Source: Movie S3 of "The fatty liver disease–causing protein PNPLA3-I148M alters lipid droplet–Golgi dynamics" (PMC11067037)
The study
PNPLA3-I148M is a common variant of PNPLA3 and a genetic risk factor for fatty liver disease. The authors used CRISPR to make paired Hep3B human hepatoma cell lines carrying either wild-type PNPLA3 or homozygous PNPLA3-I148M at the native locus, and compared them.

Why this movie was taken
It is one of four time courses (wild-type or I148M, untreated or oleic acid-treated). This one shows wild-type cells treated with oleic acid (200 µM in the matching figure). Imaging is live and label-free, on a Nanolive 3D Cell Explorer holotomographic microscope at 37 °C and 5% CO2. There is no dye: grey level reports refractive index, and lipid droplets are identified by their high refractive index (bright). Single panel, 3 × 3 grid scan, field about 275 × 275 µm. One image every 3 min; the printed clock runs from 0.00 to 23.95 h, and imaging began about 1 h after oleic acid was added. Scale bar 30 µm.

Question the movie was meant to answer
What happens, if anything, to the amount and size of lipid droplets in wild-type cells over a day with oleic acid?

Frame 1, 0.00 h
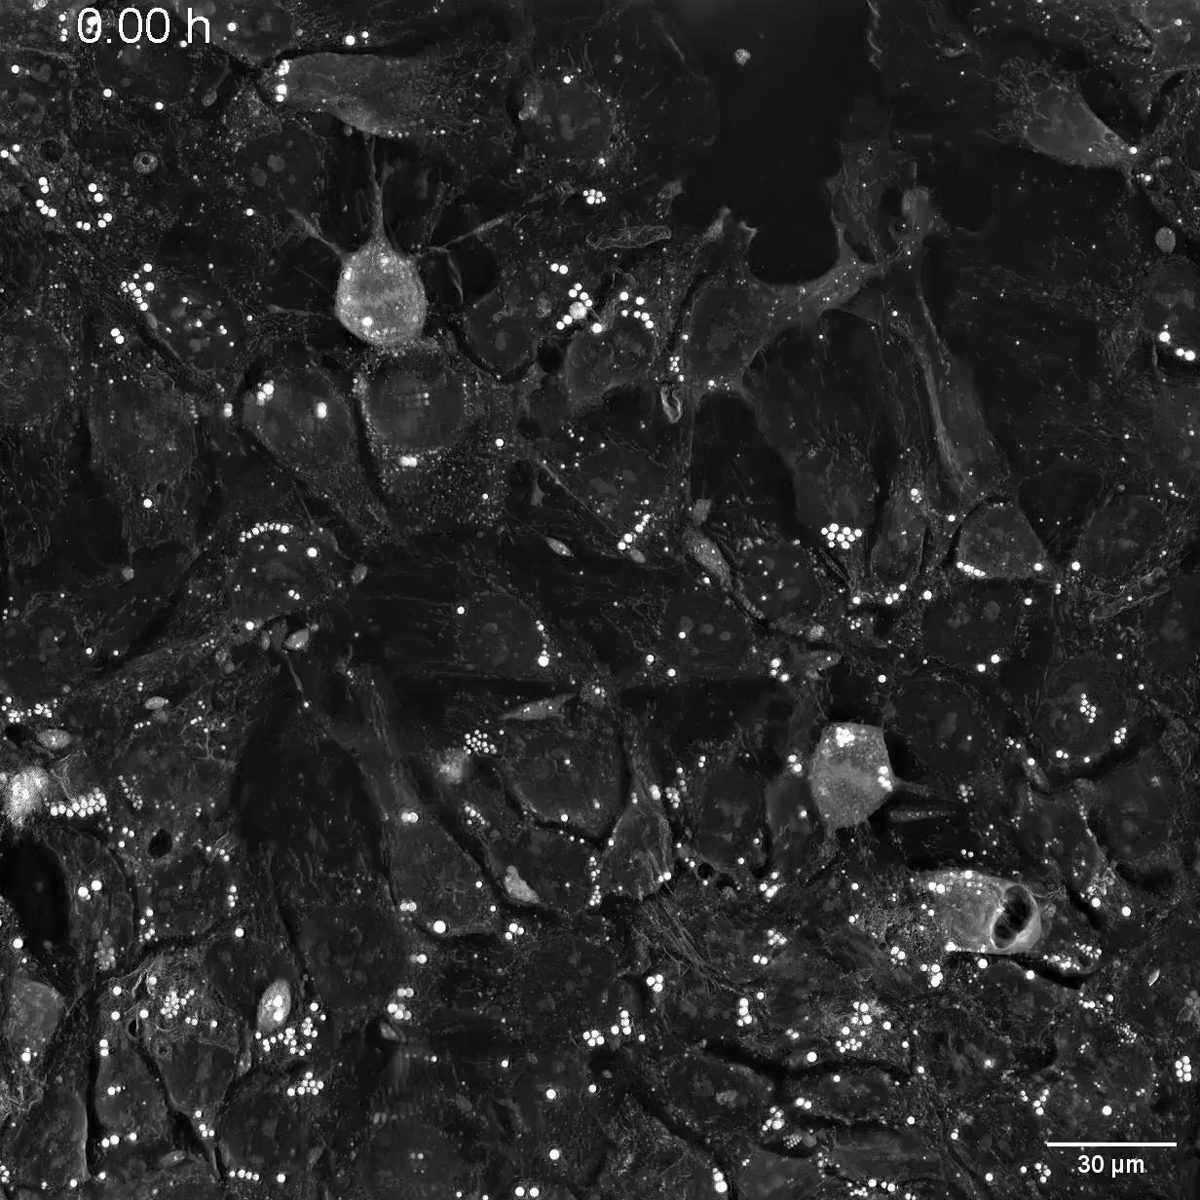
These Hep3B hepatoma cells are handling a fatty acid load. Oleic acid entering a liver cell is coupled to CoA and, at the ER, esterified into triglyceride, which buds off as droplets with a phospholipid monolayer around a neutral lipid core. Droplets grow by local synthesis or by merging, and shrink as lipases, chiefly ATGL with its co-activator CGI-58, release fatty acids for mitochondrial oxidation or re-esterification. PNPLA3 sits on the droplet surface. In other work the I148M form accumulates there and is thought to hinder lipolysis, partly by sequestering CGI-58. These wild-type cells show how storage and breakdown balance without that variant.

About 1 h into treatment, the cells already hold discrete, high-index droplets, mostly about 1–2 µm across, in grape-like clusters, arcs beside nuclei and rows near cell edges. Loading is uneven: some cells carry dozens, neighbours almost none. With no pre-oleate frame, I can't separate new droplets from existing stores. Most cells are spread in a near-confluent layer, with nucleoli and fine threads, probably mitochondria, visible. A few are compact and optically dense, one tethered by long processes that are probably retraction fibres; they could be rounding for division or stressed, and one contains large, low-index vacuoles.

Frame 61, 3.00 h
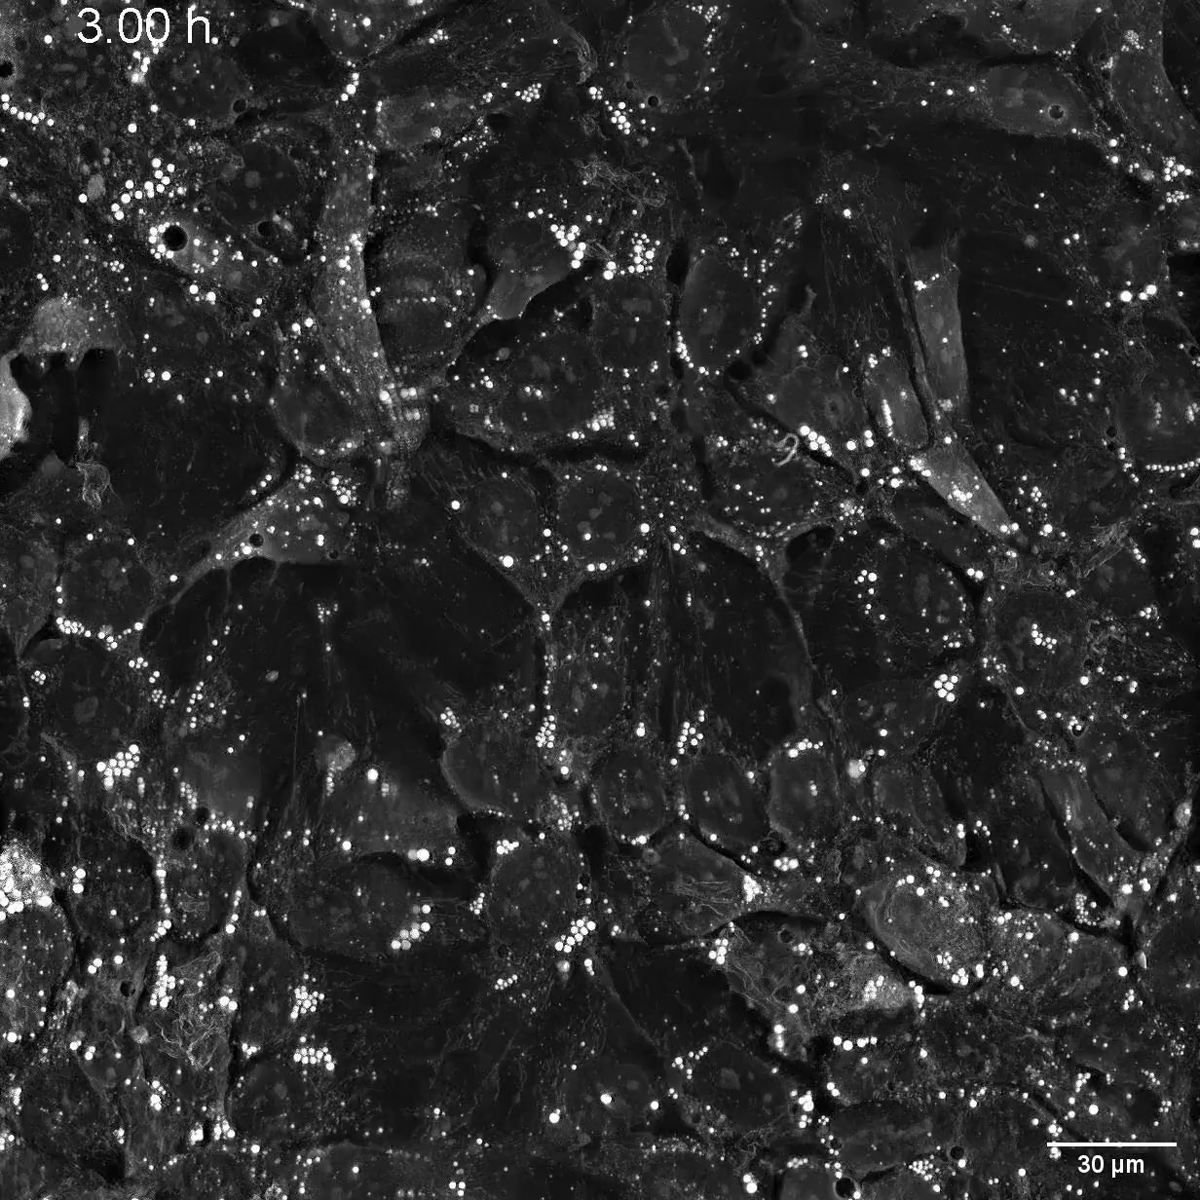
The cells are now storing oleate faster than they break it down. Small droplets have become more numerous across the cytoplasm of many cells by 3 h, including sparsely loaded ones: the field holds about 2,450 against 1,500 at the start, while those of about 2 µm or more have only gone from about 200 to 240. That pattern fits new droplets budding from the ER and filling by local triglyceride synthesis, rather than a few growing by fusion, though small droplets entering focus could add to the count. Several clusters hold together for hours as their cells shift, so contact alone isn't causing wholesale merging.

Two of the compact cells were dividing rather than stressed: each became paired or two-lobed by about 0.55 h, and their products then flattened into the layer. The vacuolated cell did something else. Its vacuoles came together into one by about 0.7 h and had almost gone by 0.95 h; a small one returned for a while, and the cell then spread by 2 h. I see no cleavage, and the cell it ends up beside was already its neighbour, so this looks like fluid vacuoles emptying or collapsing rather than mitosis. Thin cells have spread across most of the upper gap, while a new gap has opened at the left margin beside dense, retracted cells.

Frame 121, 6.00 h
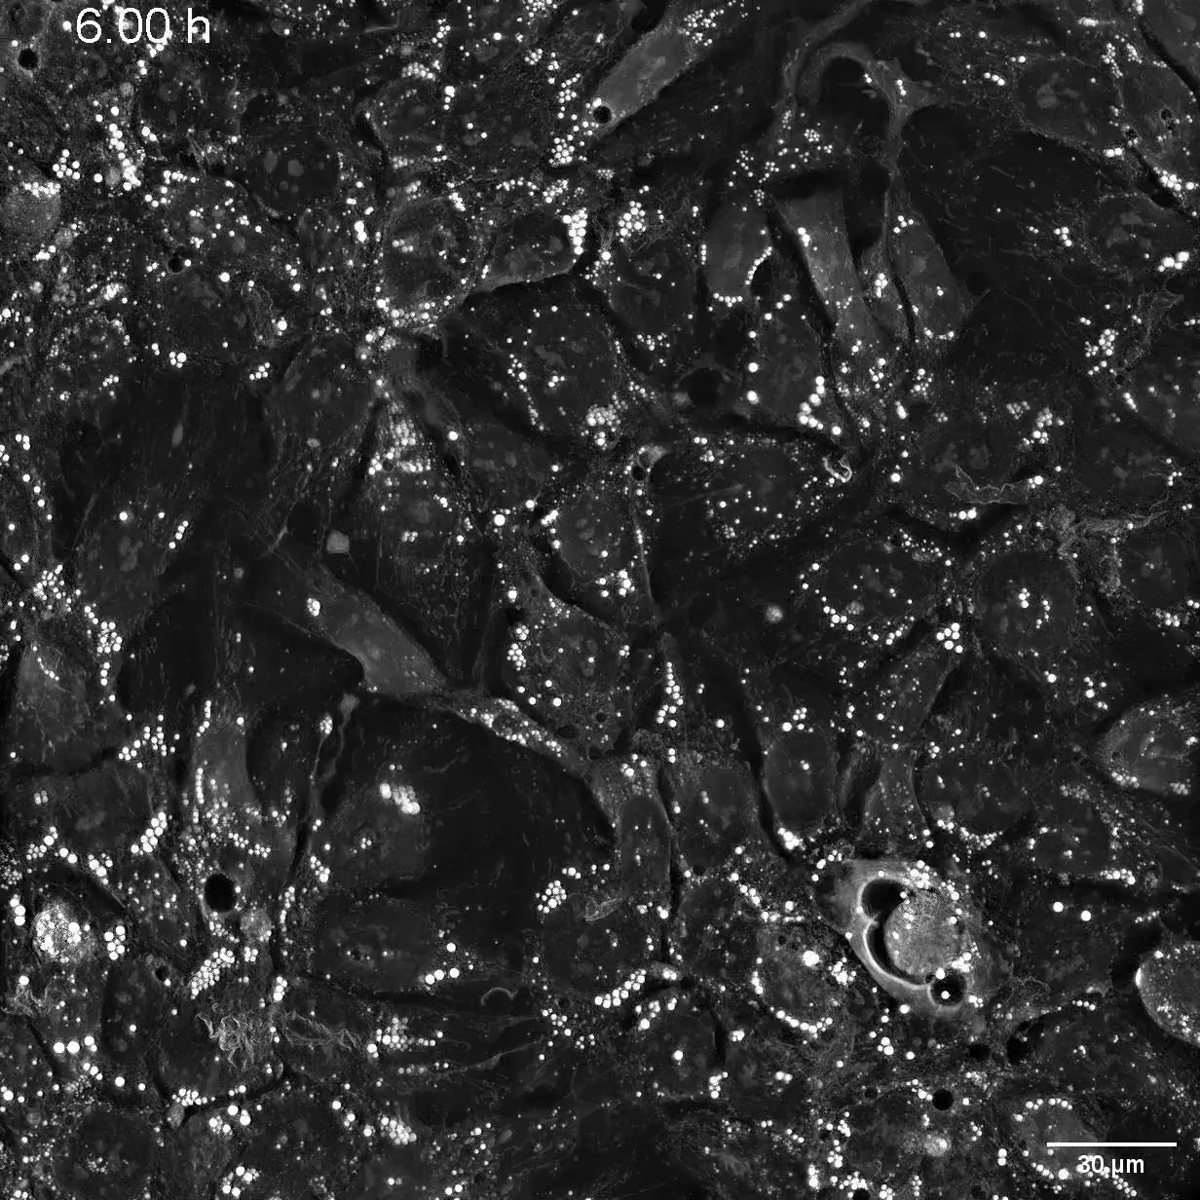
The cells are still in net storage, and triglyceride is going mainly into more droplets rather than bigger ones. By 6 h small droplets are denser through many cells, including fine submicron ones near the upper gap: the field's droplet number has risen by more than a quarter since 3 h, to about 3,150, while only about 300 are 2 µm or larger. ER budding and local synthesis therefore still outpace lipolysis. Clusters spread into rows or arcs and regroup while their droplets stay distinct, so the monolayers, probably with their coat proteins, resist coalescence. A few larger bright spots could be growth or overlapping droplets.

The left-margin gap closed within about half an hour as thin cells covered it. Toward the lower right, a dense cell compacted by 4.5 h, then developed vacuoles. By 6 h a rounded, granular body sits in a crescent-shaped, low-index space, enclosed by denser cytoplasm. This could be a cell inside another (entosis or engulfment of a dying cell) or one cell vacuolating under stress; the outcome should help decide.

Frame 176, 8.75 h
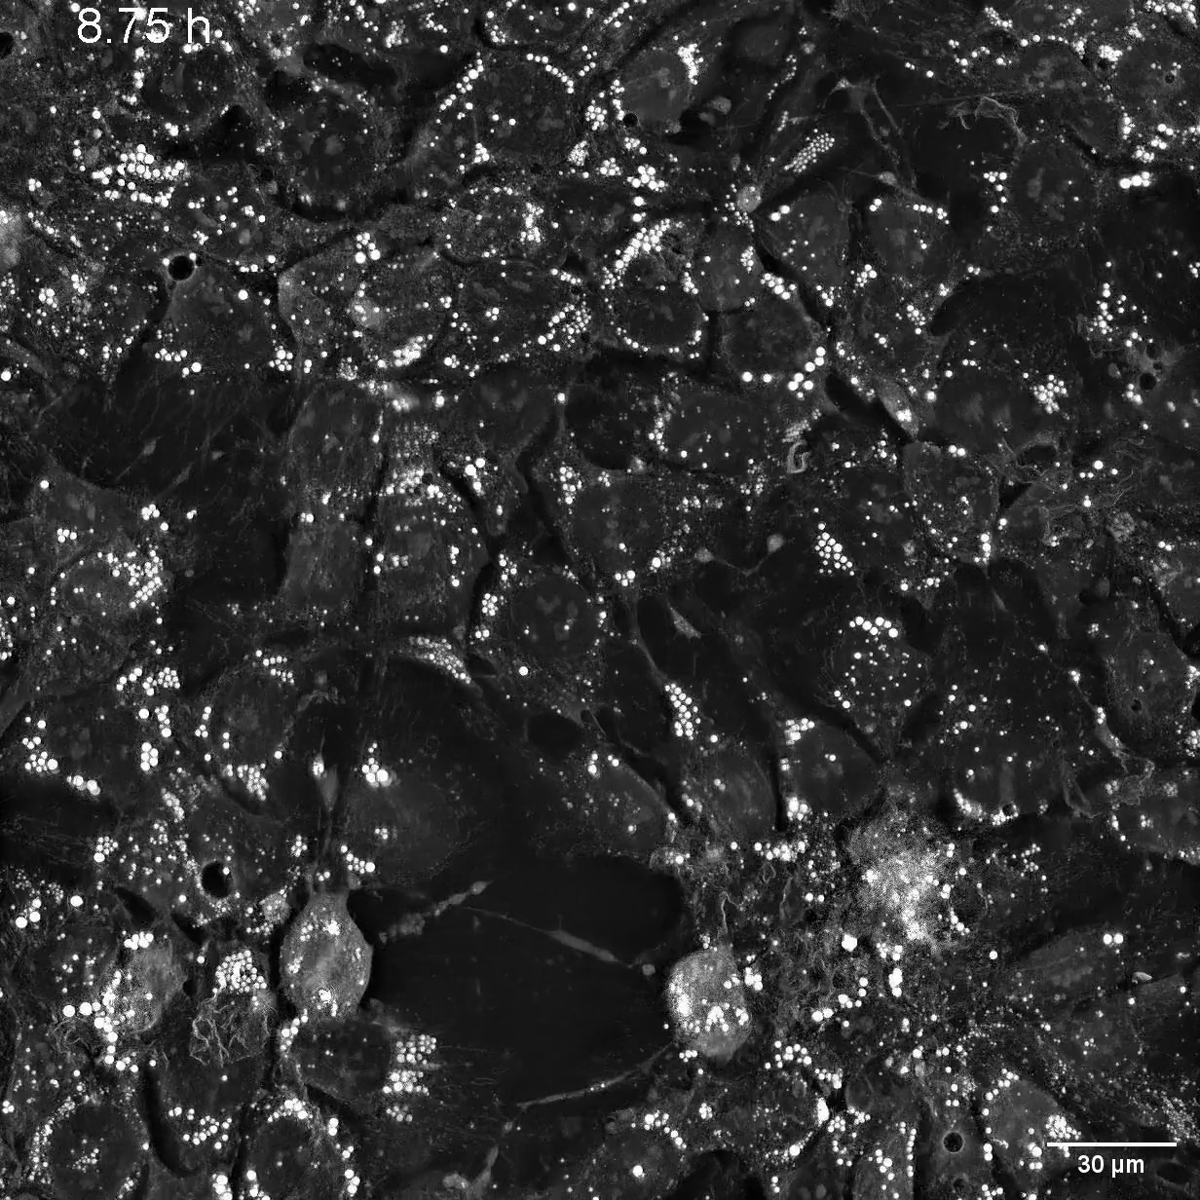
The cells are still storing more triglyceride than they hydrolyse, and individual droplets are now enlarging too. Droplet number has risen little since 6 h (about 3,150 to 3,300), but droplets of 2 µm or more have increased by about a fifth, and perinuclear arcs and peripheral clusters look fuller. Clustered droplets remain distinct for hours, so the growth is probably local synthesis rather than wholesale fusion, although focus and cell shape affect apparent size.

Fat loading has not stopped proliferation. One cell on the right rounded by 7.4 h, was paired by 7.85 h and then flattened as its gap closed; another, in the upper layer, was dumbbell-shaped by 8.1 h and had spread by 8.75 h. The latter pair visibly carried droplets, so division probably shares out the store. Two dense cells now flank a new gap spanned by probable retraction fibres; they may be dividing, but their relationship is unclear.

The body in the vacuole was not inert: between about 6.5 and 6.8 h it pinched into a rounded part and a droplet-laden part and swung to the other side of the cavity. The structure had shrunk by 7.4 h and lost its cavity by about 8.1 h, leaving a ragged granular mass. With no intact inner cell visibly emerging, death or degradation is likely, but entosis remains unproven.

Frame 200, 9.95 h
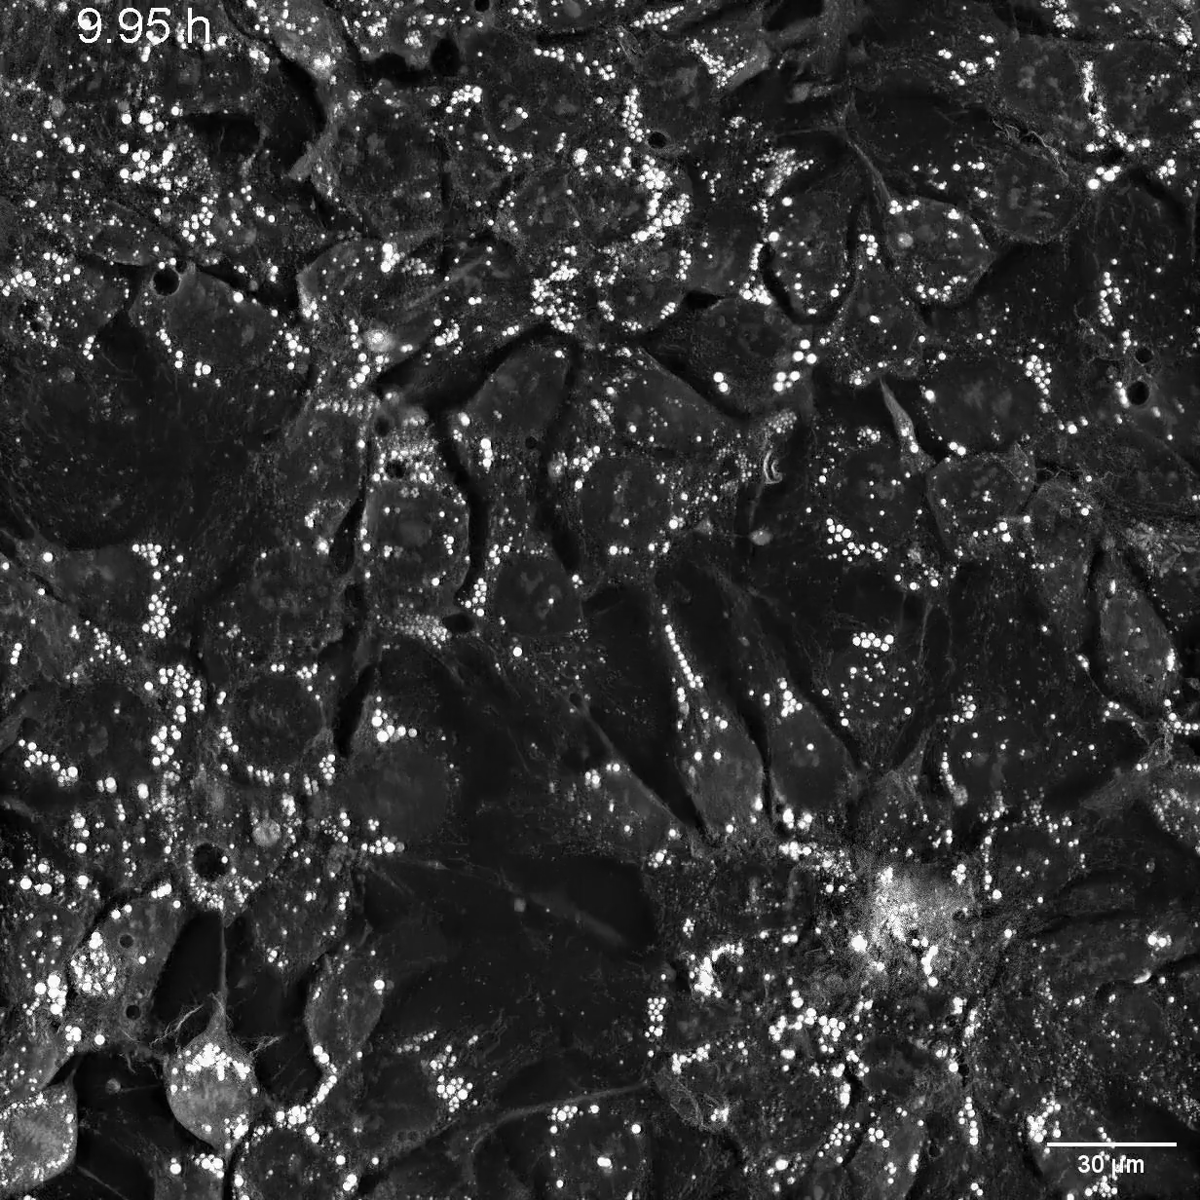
Division now dominates the visible change, while the fat store shows little change from the 8.75 h level: droplet number is flat near 3,300, though droplets of 2 µm or more are still increasing slowly. The two dense cells flanking the gap were separate dividing cells. The right one split first, clearly two bodies by 8.85 h and flattened by about 9.05 h; the left one elongated by 8.95 h, formed two bodies by 9.05–9.15 h and flattened over the next 20–30 min. Their daughters carry droplets as they spread, and thin cytoplasm now covers much of the gap, consistent with adhesions re-forming after mitosis.

Toward the lower left, a cell with a tight droplet cluster retracts from about 9.75 h and by 9.95 h is round and tethered by a thin process, opening gaps around it. A faint band crosses its droplet-free middle, and a similar band crosses its rounding neighbour from about 9.65 h. These are probably metaphase plates, so mitosis fits better than detachment under stress. The tethered cell's droplets crowd into a large cap at one pole and a smaller group at the other without visibly merging en masse, suggesting their surfaces still resist fusion under compression. The ragged granular mass persists, so its remains haven't been cleared.

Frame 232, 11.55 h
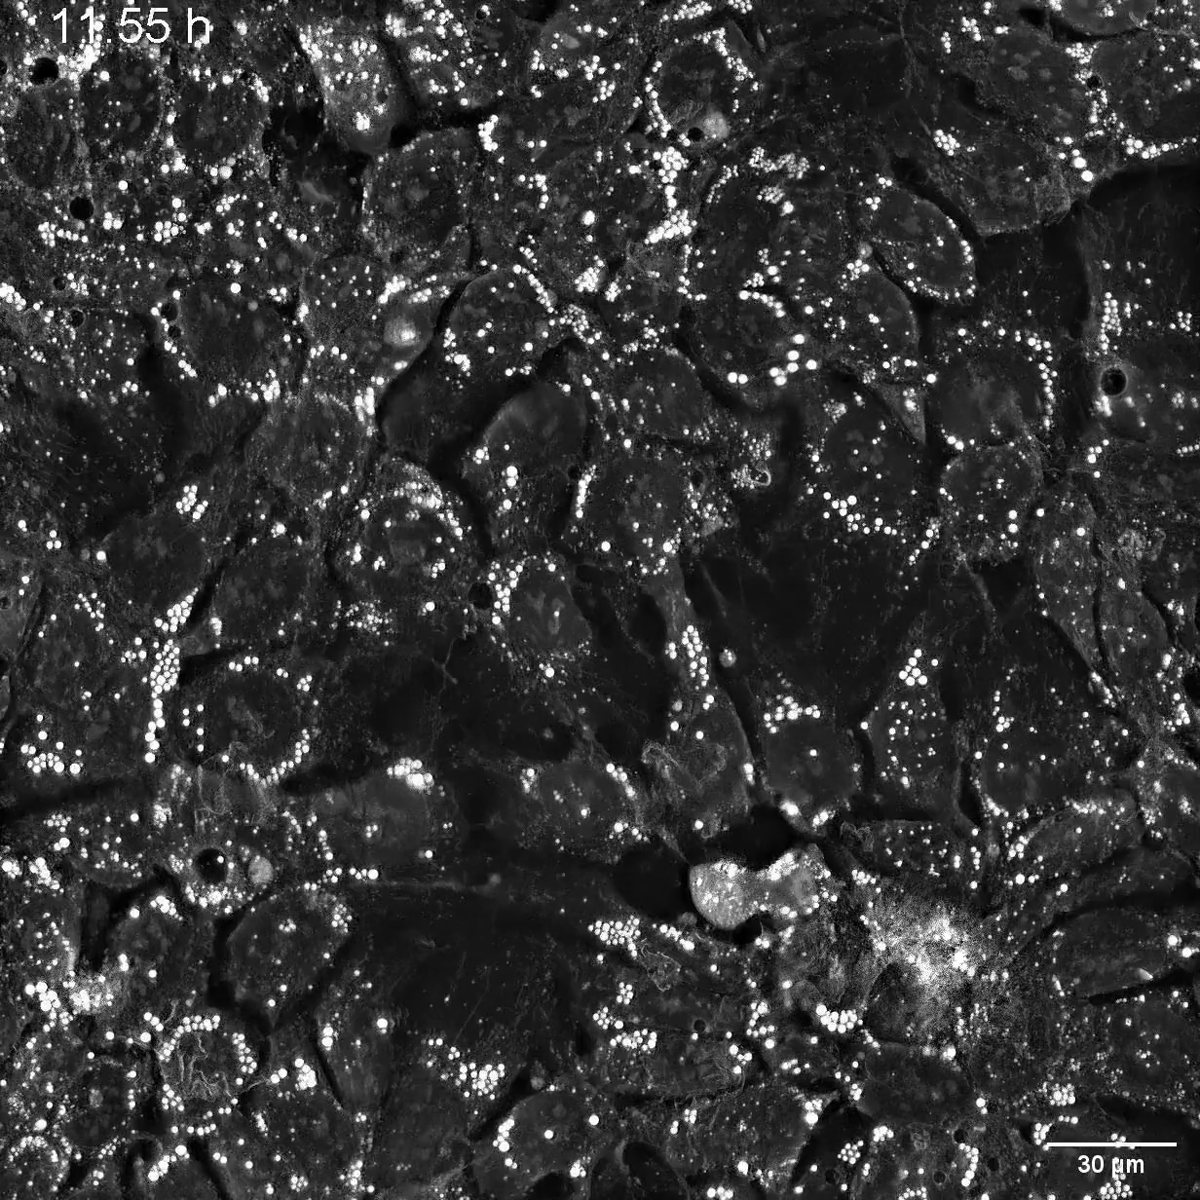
The cells keep dividing while their fat store grows again. Droplets covered about 7.2% of the field at 9.95 h and 8.4% by 11.55 h, and their number rose from about 3,300 to 3,700. Division alone cannot add to the field's total, so triglyceride synthesis is still running ahead of lipolysis.

The tethered, rounded cell at lower left was in mitosis rather than detaching: it elongated at 10.15 h, was two-lobed by 10.20 h, and its products had flattened by 10.50 h. Its neighbour had split a few minutes earlier, by 10.15 h. The tethered cell's droplet cap went largely to the upper daughter, which looks much the more heavily loaded, although its sister lies partly beyond the field. Those droplets then spread into a ring around what is probably the daughter's nucleus, still as separate beads. Compression during mitosis therefore did not cause wholesale fusion, and the store was inherited, apparently unevenly, rather than consumed. Beside the granular mass, another cell was rounded and dense by 11.30 h and dumbbell-shaped by 11.55 h, consistent with cytokinesis.

Elsewhere, a row of droplets beside a nucleus lined up by 10.75 h, then bunched by 11.30 h, probably through cytoskeletal transport or cell-shape change. The granular mass still isn't cleared.

